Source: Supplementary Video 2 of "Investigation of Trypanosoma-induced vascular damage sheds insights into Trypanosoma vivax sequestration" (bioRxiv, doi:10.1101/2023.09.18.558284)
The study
The authors infect C57BL/6 mice with Trypanosoma brucei, T. congolense or T. vivax and use microscopy, including imaging in living, anaesthetised mice, to compare how each species interacts with blood vessels and affects them.

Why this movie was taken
It is one of a set used to watch T. vivax (strain Y486) directly in vessels, here in the pancreas of an infected mouse. The mouse was injected intravenously with 70 kDa FITC-Dextran, a dye that marks the blood vessel interior and can leak out, and Hoechst 33342, which stains DNA. The parasite body is seen by contrast against FITC-Dextran. The movie is one panel in a blue-to-cyan colour scale with no channel label; the signal is probably FITC-Dextran. Spinning-disc confocal, 5 frames per second; the file has 15 frames, so about 3 s if none were dropped. No clock or scale bar; infection day not stated. The caption does not mention blocked blood flow, unlike those of two other pancreas movies.

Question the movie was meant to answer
How does T. vivax behave inside a pancreas vessel, in body shape, flagellar movement, position and any contact with the vessel wall?

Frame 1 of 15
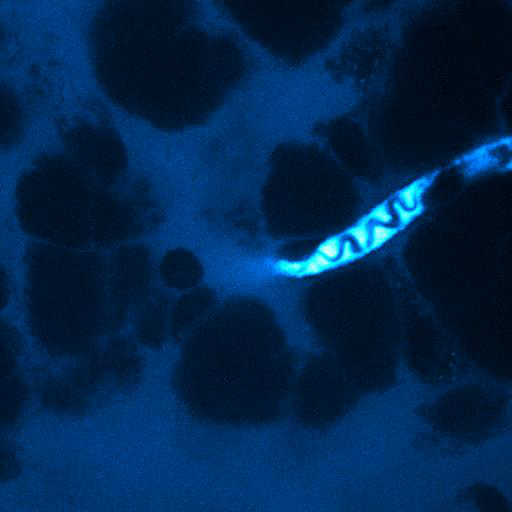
The lumen of a pancreatic capillary holds at least one T. vivax, its body thrown into a train of tight bends. Plasma carrying what is probably FITC-Dextran fills the vessel brightly, and the parasite excludes the dye, so it shows as a thin, dark, snaking silhouette. The silhouette seems interrupted midway, so this may be one cell dipping out of the optical section or two lying end to end. The large dark profiles around the vessel are dye-excluding tissue, probably acini or fat cells. The weaker signal between them suggests dextran in the interstitium, through leak or normal filtration, though out-of-focus light could add to it.

In trypanosomes generally, dynein drives a flagellum attached along the body. Waves usually run from its tip toward its base, bending the whole cell and pulling it flagellum-first. In a capillary, where red cells normally pass in single file, such bends can meet the endothelium.

Here several crests reach or nearly reach opposite walls, so the body spans most of the lumen, but closeness in one section does not prove adhesion. No clear red-cell shadows share this segment, and it narrows at both ends; one frame cannot tell whether blood is flowing. The coming frames test whether these bends travel, and whether the parasite advances, drifts or holds its place.

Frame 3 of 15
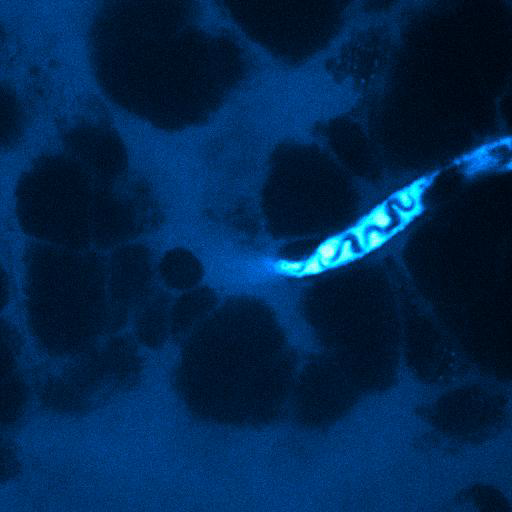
The parasite stays in its capillary segment and reshapes its bends, with little net displacement over about 0.4 s. The segment has two tapering ends: one fades out of the section, and the other is a pinched neck beyond which the capillary continues. Toward the fading end, the nearest bend opens and drops to the wall, and a thin dark thread, faint in frame 1, sharpens just beyond it. It is probably a flagellar or slender body end, though this could be a tilt into focus rather than forward travel. The middle bends flatten or sharpen, while the hook beside the pinched neck keeps nearly the same curve.

Normal capillary flow, often hundreds of micrometres per second, would have carried a free cell well along by now. So flow here is probably slow or absent, or the parasite is braced or attached; these frames cannot separate the two. Freely swimming T. vivax in mouse blood beat about 14–29 times per second (PMC4752354), or three to six beats per frame here, so wave direction is not readable, but the crisp outline argues against large, fast bending during each exposure. The midway gap keeps about the same width, so one cell or two remains open.

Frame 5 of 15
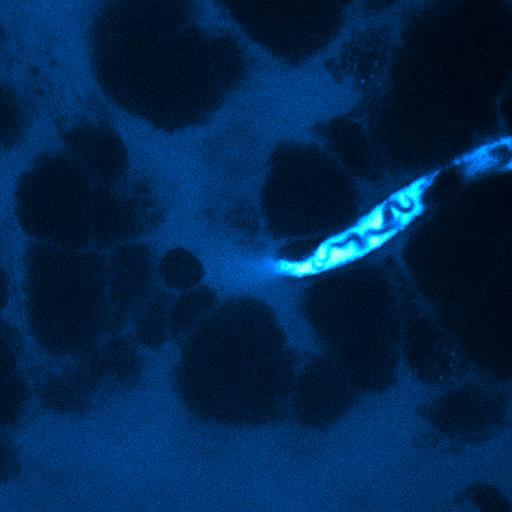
The parasite keeps beating in place, and the motion is lopsided: the half toward the fading end is reworked, the middle strand flattens, and the hook beside the pinched neck hardly moves. The thin thread fades from the narrowing within one frame, then a faint, thin curl shows just inside it. Its earlier appearance was therefore a transient probe or a tilt through focus, not steady advance. The thinness and mobility suggest this is a flagellar, leading end. The hook is thinner than the limb beside it as well, so the opposite end need not be a posterior.

The trough near the thin end lifts off the vessel wall and the neighbouring crest flattens, so contact there was brief and probably just the beat pressing on the endothelium. The hook's persistence makes it the better candidate for a holding point, though wedging at the pinch or weak bending there would look the same.

The body now reads almost continuously, which favours one cell, although two ends meeting would look alike. The limb beside the hook blurs and gains a faint shoulder, from a tilt, a fast stroke or a second strand, so the earlier argument against fast bending no longer covers the whole body.

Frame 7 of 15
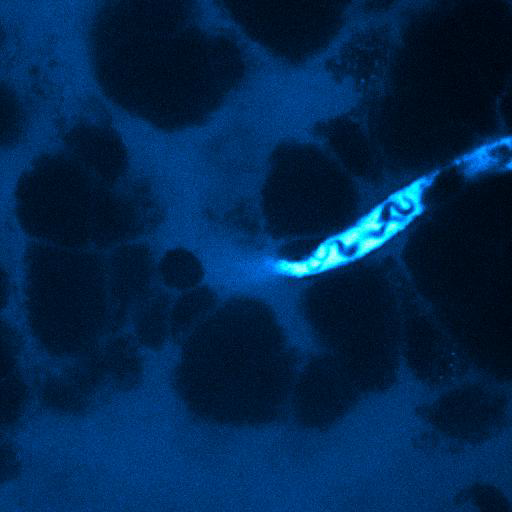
The half toward the fading end keeps beating while the hook by the pinched neck holds, and the two halves now part in this section. Over about 0.4 s, the moving half's crest and trough appear nearer the fading end, mostly in the first step. The bends then steepen into a compact tick shape, pressing the trough toward the wall. If its thin end is the flagellar tip, this looks like base-to-tip travel or forward movement, but a normal tip-to-base wave sampled too slowly could look the same.

At the moment of parting, the two inner ends lie side by side rather than joined. The midway gap then reopens to about two body widths, so the earlier case for one continuous cell is weakened and two trypanosomes become likelier, although a bridge tilted out of focus is still possible.

The limb beside the hook sharpens, and the middle strand it joins pulls away from the wall, so contact there also looks transient. The hook still never leaves its pocket, which keeps anchoring or wedging possible, and the lack of bulk drift again suggests weak flow.

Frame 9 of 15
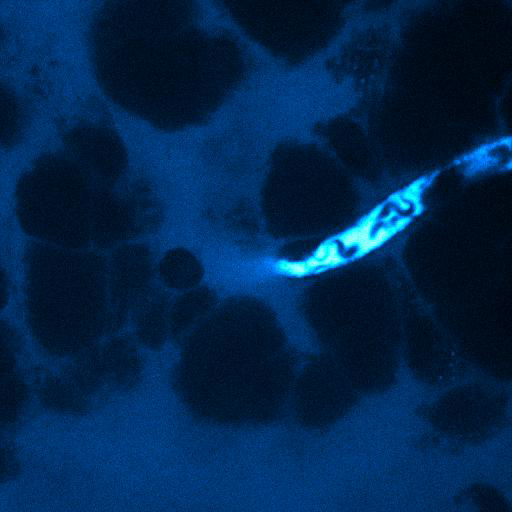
Activity shifts to the other half, beside the pinched neck: its crest and hook hold position while its inner strand, toward the midway gap, is reworked. In frame 7 this strand curled across the lumen toward the tick-shaped parasite. It swings straight within about 0.2 s, then changes less, and a short side spur, a faint band before, sharpens between it and the hook. The spur could be a fold of the same body, a stretch of flagellum, or part of another parasite.

The tick-shaped bend, so active before, barely responds to that swing and the gap stays open, so the two halves look mechanically uncoupled. That favours two trypanosomes, though a slack bridge outside the optical section could also hide the link.

Beyond the tick, faint thin lines run toward the fading end, and a dark streak sharpens near the wall there. They lie where the thin curl was seen earlier, so they may be the same flagellar end, which would put this parasite's thicker part at the gap. Neither half drifts, consistent with weak flow or holding, but adhesion remains unproven.

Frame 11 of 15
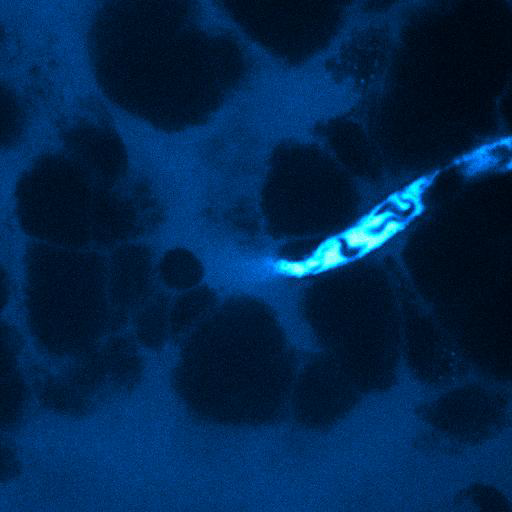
The half beside the pinched neck keeps its outer S-bend, including the hook, but its inner part reorganises into two roughly parallel strands. The straight strand that crossed the lumen in frame 9 is gone by the next frame. In its place, one arm tapers along the wall from the crest, while a separate wavy strand lies beside it and by now reaches the hook's trough. The earlier side spur was therefore probably part of this second strand.

An unbranched trypanosome should not show three arms meeting at the trough, so overlapping parasites are favoured, making more than one cell in this half possible. A dividing cell or a body looped through the focal plane could look similar.

The tick-shaped parasite shifts only slightly and has now kept its bend for about 0.8 s. At the 14–29 beats per second of free swimmers (PMC4752354) that would span 11–23 beats, so its beat is probably slowed or stalled, unless sampling keeps catching the same phase. The thin lines beyond it blur, but the wall streak persists, so a flagellar extension there remains possible. Local reshaping without bulk drift still fits weak flow, wedging or attachment; the wall-hugging arm shows proximity, not adhesion.

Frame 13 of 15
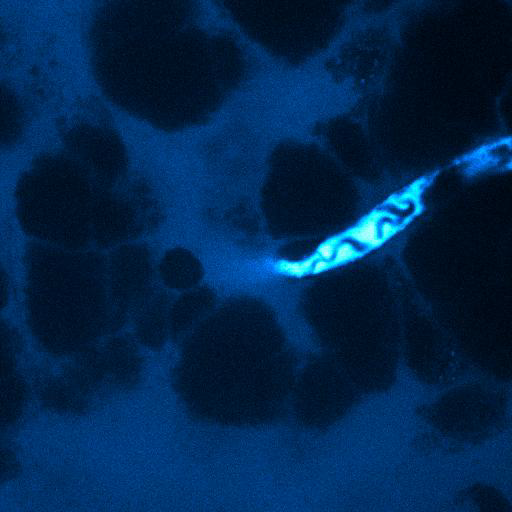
The tick-shaped parasite starts beating openly again. Its thin end changes first: the wall streak becomes a clear arc within about 0.2 s, while the main bend is little changed. In the next 0.2 s the bend itself reshapes into a broad arch, and a thin, wavy strand continues from it toward the fading end, meeting a second thin strand there. This supports a flagellar end pointing away from the pinched neck, with the thicker, darker body near the midway gap, though tilt could also thin the silhouette. Change starting at the thin end fits a tip-to-base beat, but slow sampling could mislead.

In the half beside the pinched neck, the second strand folds into a cane shape with a steep limb ending near the wall, and dye-filled plasma now separates it more clearly from the S-shaped strand. That strengthens the case for overlapping cells there, without excluding a looped or dividing one.

The tick's reversal into an arch argues against a fixed attachment at that bend, but not against attachment elsewhere. The cells still reshape without being swept along, so flow is probably weak or they are wedged.

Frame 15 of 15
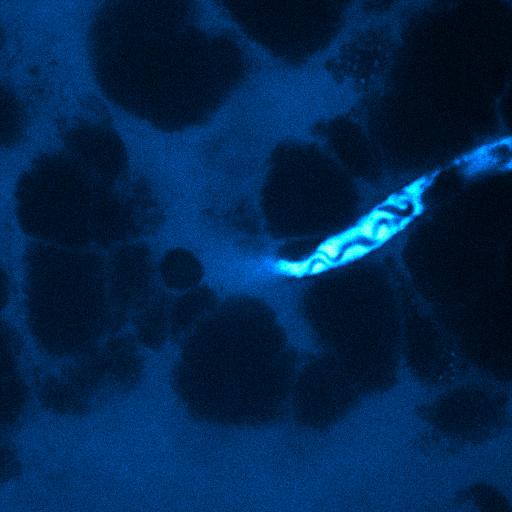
The parasite on the fading-end side keeps beating, and its main bend moves along the body toward the midway gap. Its arch steepens, then its crest slides toward the pinched neck and flattens into a long limb that nearly reaches the cane-shaped strand. With the thin end having changed first, this fits the usual tip-to-base wave, although slow sampling could disguise the true direction. Near the fading end, the two thin strands become nested arcs, perhaps a looped flagellum or another overlapping cell.

The cane's steep limb curls and lifts from the wall, so that contact also looks transient. The S-shaped strand by the neck changes least from frame to frame, but across the movie its hook, thin and faint at the start, has steadily filled with dark body. Its cell has probably crept or rolled into that pocket, or tilted into focus. The narrower gap brings the halves closer without proving a link.

Over the movie's roughly 3 s, the parasites work in place, bending across the lumen and repeatedly approaching the endothelium, without being carried away. No passing shadow is seen in the capillary beyond the neck either. Weak flow, confinement or attachment at an unseen point could each explain this; stable adhesion is not demonstrated, and the cell count remains uncertain.

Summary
In a pancreatic capillary, dye-filled plasma outlines at least one *T. vivax*, and probably two or more, beating in place for about 3 s. In trypanosomes generally, dynein drives a flagellum attached along the body, so each beat bends the whole cell; here those bends span most of the lumen. The segment lies between a pinched neck and an end that fades from the section. At 0 s the silhouettes form a serpentine train. By 0.8 s a thin thread at the fading end has sharpened and vanished, and that half is being reshaped while the hook beside the pinched neck holds. From 1.2 s a wide gap separates the halves, and the fading-end half keeps a tick-shaped bend for about 0.8 s. Meanwhile, around 1.6–2.0 s, the neck-side half shows a spur, then two roughly parallel strands, favouring overlapping cells, though a looped or dividing one is possible. At about 2.2 s the fading-end parasite's thin end changes, by 2.4 s its tick becomes an arch, and by 2.8 s its crest has slid toward the gap. The capillary outline barely changes, and no parasite is swept out. Weak flow, confinement or unseen attachment could explain this.

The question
The movie answers partly. Body shape is clear: slender, strongly bent cells (frames 1, 5, 15). Beating is clear as whole-body bending, but the flagellum is not securely resolved from the body. Free *T. vivax* in mouse blood beat at about 14–29 Hz (PMC4752354), too fast for 5 frames per second to establish beat rate or wave direction. Some bends here persist for many such beats, so the beat may be slowed. In frames 11–15 change passes from a thin end to the main bend and then toward the gap, which fits a tip-to-base wave. Position is fairly clear: the parasites stay in one segment throughout. Wall contact is only suggested. Crests nearly reach the endothelium in frame 1, several contacts lift away (frames 5, 7, 15), and an arm lies along the wall in frame 11. Stable adhesion, cell number and flow remain unresolved.

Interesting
1. The pinched neck persists beside a rounded dark profile, with no clear red-cell shadows in the segment and no shadow seen passing beyond the neck. A contracted pericyte, bulging endothelial nucleus or lodged cell might restrict flow and exclude red cells, leaving a plasma pocket. Confidence in the cause is low. Hoechst, a pericyte reporter and labelled red cells or plasma tracers would test it.

2. A rounded hook beside the pinched neck stays in the same pocket throughout while neighbouring strands change, yet it goes from thin and faint to thick and dark. A cell may be creeping or rolling into a wall-shaped pocket, held there, or tilting into focus. Confidence is high for the persistence, moderate for the thickening as more than focus, low for attachment. Fast volumetric imaging with labelled endothelium, plus altered flow, would separate these.

3. Adjacent strands move largely independently, and the two inner ends lie side by side in frame 6. Together the silhouettes in frame 1 are roughly 20 body widths long, against about 12 for a single *T. vivax* in the study's heart movie. Several parasites therefore probably share the pocket, trapped together, gathering, or daughters of a division. Confidence is moderate to high for more than one cell, low for the reason. Hoechst could count nuclei and kinetoplasts, and mixed-colour parasites, if available, would distinguish gathering from division.

